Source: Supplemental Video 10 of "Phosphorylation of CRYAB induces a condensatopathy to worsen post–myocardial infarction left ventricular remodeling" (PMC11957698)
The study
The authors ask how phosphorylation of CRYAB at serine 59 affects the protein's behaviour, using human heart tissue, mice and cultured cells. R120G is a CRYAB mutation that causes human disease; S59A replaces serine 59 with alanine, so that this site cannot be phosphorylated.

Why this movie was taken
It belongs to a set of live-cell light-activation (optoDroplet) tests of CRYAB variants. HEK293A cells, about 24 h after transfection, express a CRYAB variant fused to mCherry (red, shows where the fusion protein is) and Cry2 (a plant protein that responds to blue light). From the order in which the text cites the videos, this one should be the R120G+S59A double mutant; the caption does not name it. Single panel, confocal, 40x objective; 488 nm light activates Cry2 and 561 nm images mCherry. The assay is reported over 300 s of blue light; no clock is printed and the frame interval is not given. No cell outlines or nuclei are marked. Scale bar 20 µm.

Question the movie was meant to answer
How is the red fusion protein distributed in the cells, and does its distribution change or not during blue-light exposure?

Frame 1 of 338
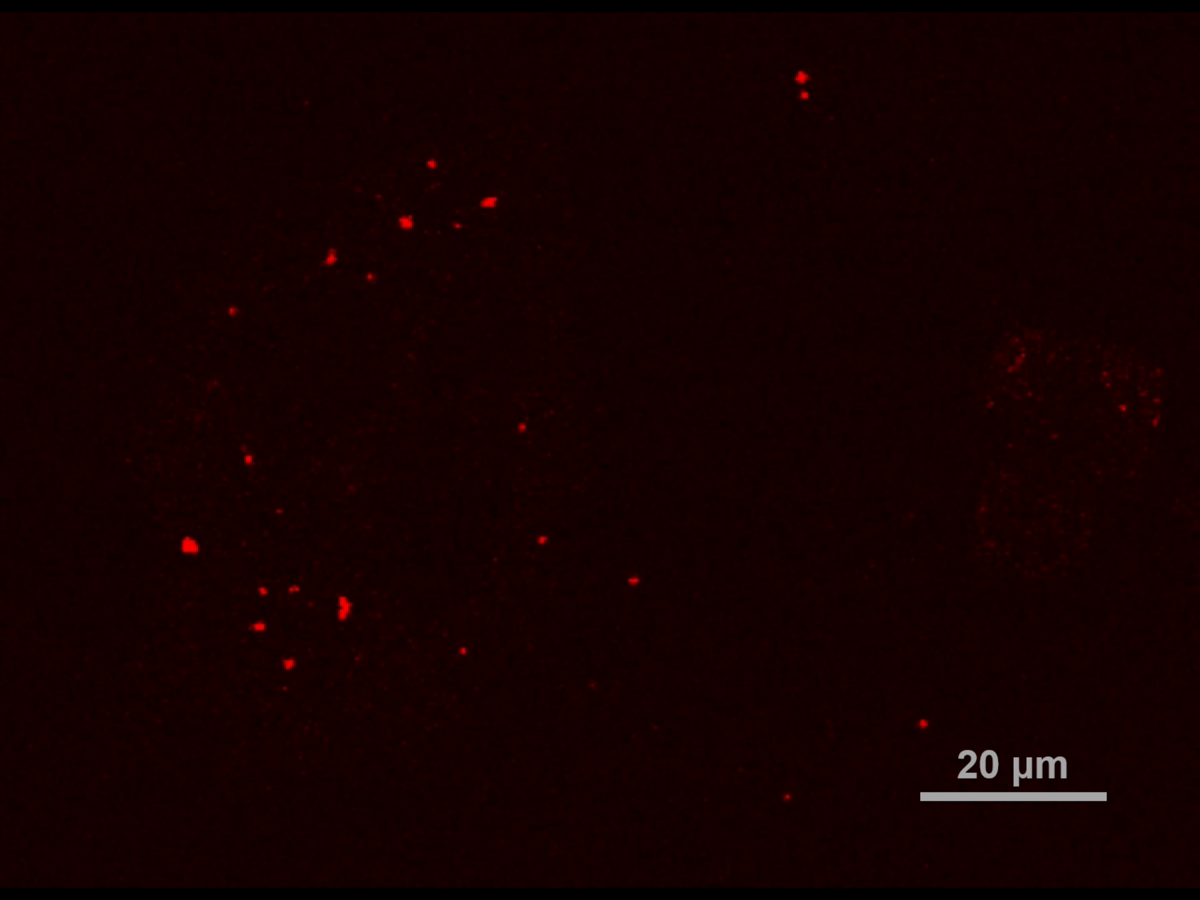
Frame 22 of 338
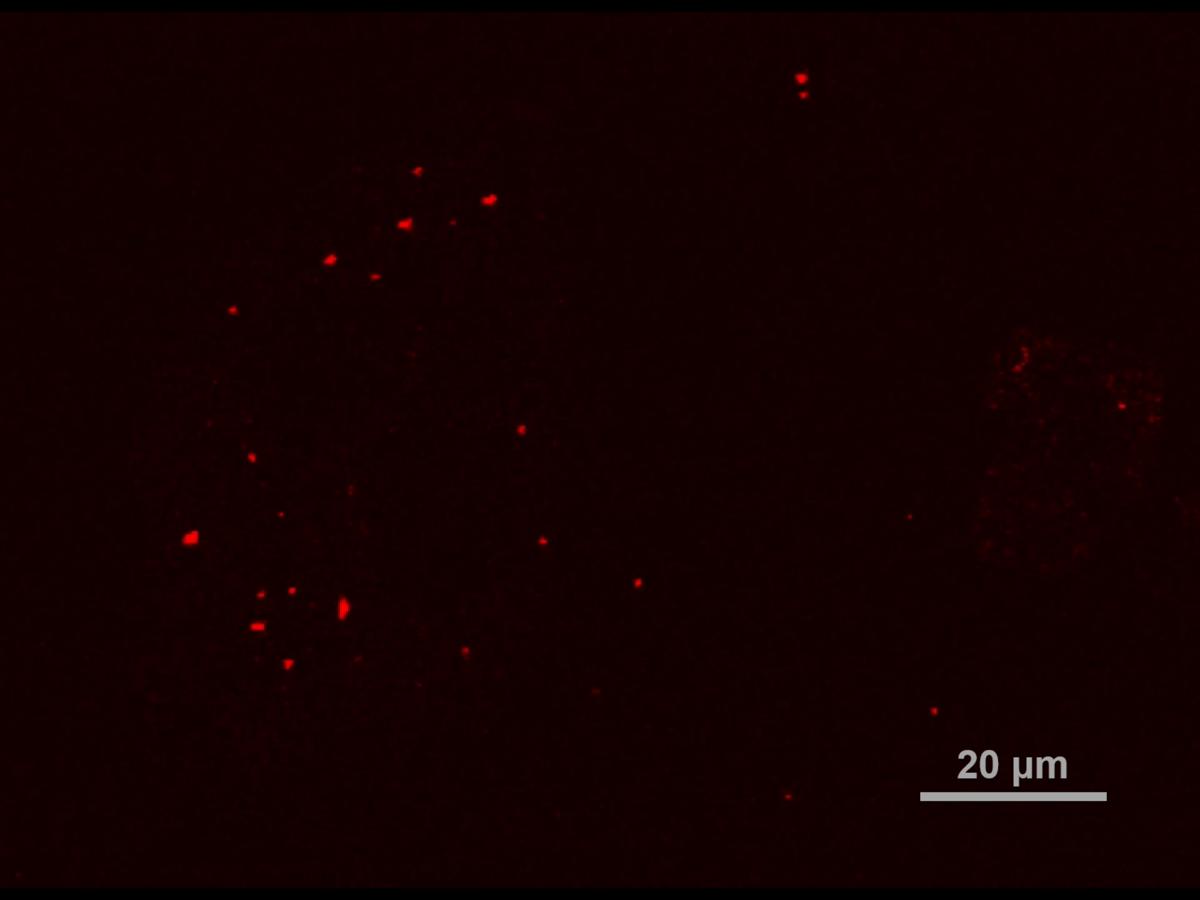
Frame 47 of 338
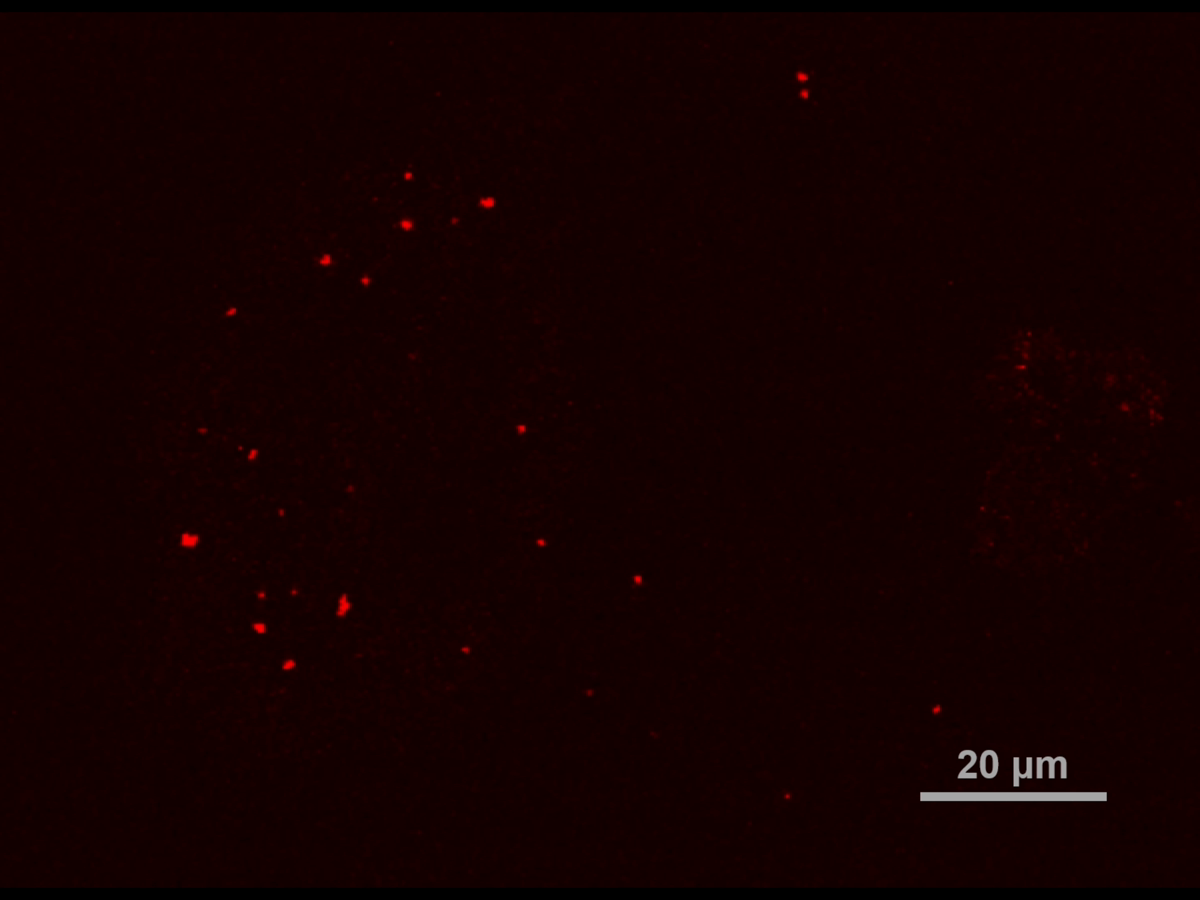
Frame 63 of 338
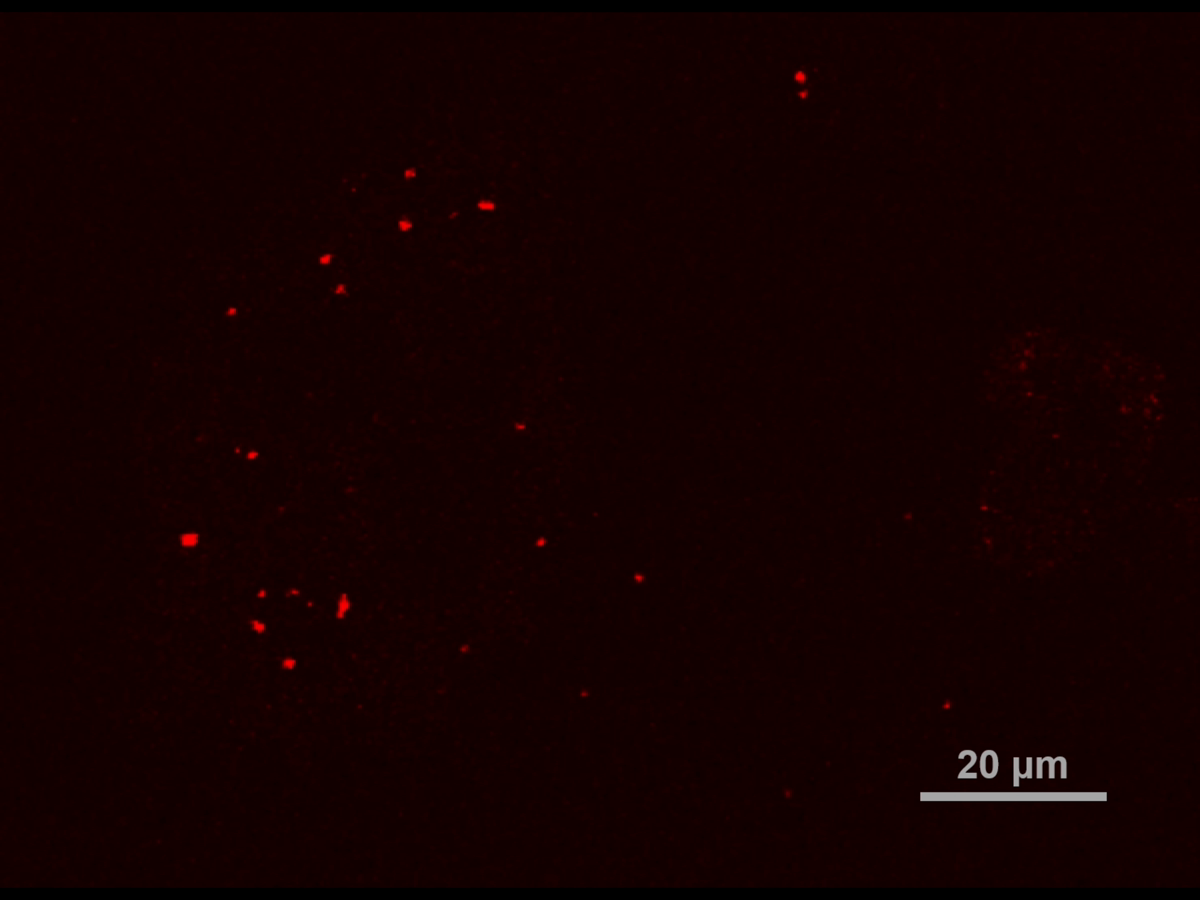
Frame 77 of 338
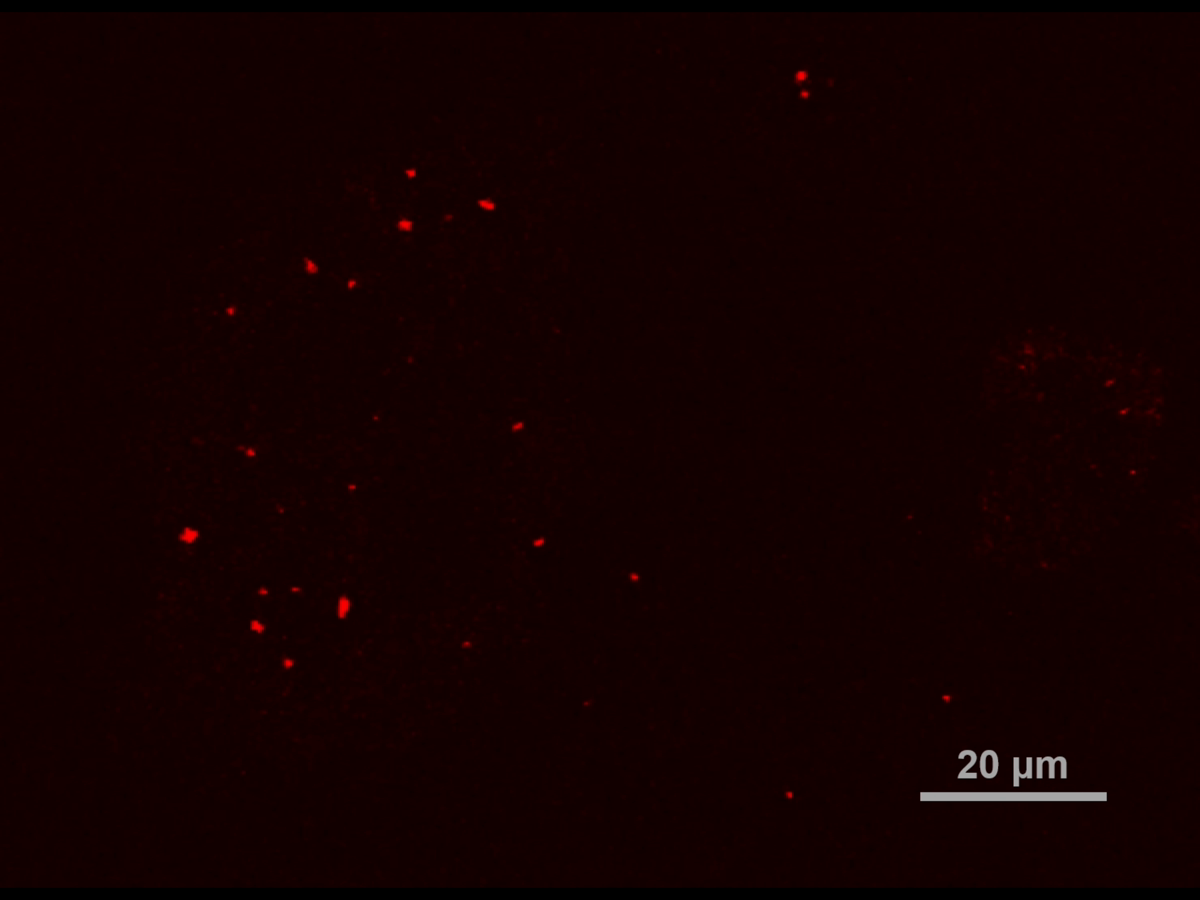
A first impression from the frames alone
The movie may start mid-recording: frames 93–338 appear to come before frames 1–92, as in a captured looping playback. Seen: the last frame resembles frame 1 much more than frame 87, just before the jump. By eye on the contact sheets (about 0.35 µm per sheet pixel), the isolated focus above the scale bar is at nearly the same place in frames 338 and 1, but about 3–4 µm away in frame 87. It then continues in that direction through frames 1–87. The outer focus right of the large cell moves outward from 93 to 338, and frame 1 begins where it ends. The upper-left pair also matches frame 1 better than frame 87. The upper-edge focus is upright just after 93, tilted by about 231–338, still tilted and wider at 1, and nearly horizontal by 58–87, which reads as one slow turn if frame 1 follows 338. Inference: a mechanical jolt with elastic recovery should return the field to its state just before the jolt (about frame 92), not to frame 1. Playback wrapping to its first image at frame 93 explains the single jump in both cells, the unmoved close pair, the apparent wandering and return, and the held images. The join is not seamless: the weak body at the upper edge is about 3.5 µm away between 338 and 1, and the left focus about 1.5–2 µm, so images may be missing. If this holds, frame 93 is nearer to light onset and the before/after comparison used for this variant is wrongly ordered.

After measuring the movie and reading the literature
Video 10 starts mid-recording and wraps around
The jump at frame 93 of this one video is not the protein or the cell moving: its first 92 frames are really the end of the recording, as the timed pictures of the same cell in the paper's own figure show.

The movie follows bright red bodies of a CRYAB double mutant in two cells under blue light. In file order the bodies shift slowly, everything jerks at frame 93, and then the cell seems to drift back. If real, that would be a contraction or a disturbed dish. The first reader proposed that the file starts late in the recording and returns to its beginning at frame 93. For this movie the evidence supports that order. Raw timestamps, the direct test, are not available.

The file holds about 44 distinct images, each repeated seven or eight times. Of 44 neighbouring pairs only 92->93 is badly matched (0.44; the others at least 0.77). Over 19 bodies the median ordinary step is 0.20 µm, the frame 93 step 1.28 µm, and the step from the last frame to the first 0.76 µm, smaller than the jump in 14 of 19 bodies. The last frame lies 1.26 µm from frame 92. A jolt with recovery predicts the reverse. The join is still not an ordinary step, so images are probably missing there.

The decisive test is Figure 2G, which shows this cell with printed times. I read 16 positions per panel by eye and fitted them to every image. The 0 s panel matches frames 101-107 to 0.35 µm and misses all of frames 1-92 by at least 2.0 µm. The 300 s panel matches frames 85-92 to 0.32 µm and misses all of frames 93-338 by at least 1.6 µm. Leaving out any body keeps both results, as does resampling with reading error in over 99% of trials. Without the three fastest bodies the margin shrinks to about twofold. The 100 and 200 s panels match no image well and do not settle into either block, so they neither help nor contradict.

Video 7 has a small version of the fault: its own last image stands first for five frames. That is 1 of 5 other movies opened; four show none. Held images and Video 7 suggest a captured looping playback, but two clips joined in the wrong order would look the same.

The consequence is limited. Figure 2G is in the right order and nothing suggests that the published 0 versus 300 s measurements were reversed. The paper does not mention the fault. Anyone measuring from the video would meet a false event and a false baseline: in true order the area of bright bodies rises from about 21-22 to 28 µm². This is one cell, and a pair away from it brightens too, so I do not read it as light-driven growth. The finding is a presentation artefact, useful for reuse of the video, not biology.

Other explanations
Mechanical jolt or refocus at frame 93 with recovery: about 1%. For: one jump across the field, foci dimmer after it. Against: the isolated pair moves 0.09 µm while others move up to 6.7 µm; the last image is closer to frame 1 than to 92; Figure 2G puts t=0 after the jump and t=300 before it.

Two clips of the same recording joined in the wrong order by hand, rather than a playback wrap: about 7%. It gives the same reversed order and the same gap; the movie cannot separate the two. Video 7 favours the wrap.

Cell contraction or a light-triggered event: below 1%. Against: the figure match; the change takes one image step.

Figure 2G panels swapped and the movie order right: about 1%. Against: it would still need an event to make the jump.

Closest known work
PMC11957698 (opened): Figure 2G shows the same cell at 0, 100, 200 and 300 s, which settles the order; left as new is only that the posted Video 10 is out of order and probably incomplete, and that Video 7 opens on its last image.
PMC13604679 (opened, matched passages): the same kind of mCherry-Cry2 assay in HEK293T cells, another protein; nothing on frame order in the passages read.
Searches for an erratum or for papers on video order gave nothing relevant (titles and abstracts only).

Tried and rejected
Image correlation alone was not decisive (0.55 across 338->1 against 0.44 across 92->93), so the figure match was used.
Bleaching as a clock failed: the small cell is flat and the foci brighten.
Ordering the t=100 and t=200 s panels failed: the best image changes with the foci used.
The gap length could not be fixed: opened movies hold 52-72 distinct images, but a t=100 s panel after the 32 images of frames 93-338 would imply more.
12 of 19 foci have frame 93 nearer 338 than 92, only a weak majority.
Gradual blocks in s060 and other7 are not jumps; other1 ends on a blank frame.
Figure and movie scale bars disagree by about 27% for this cell (fit scale 0.62); not pursued.

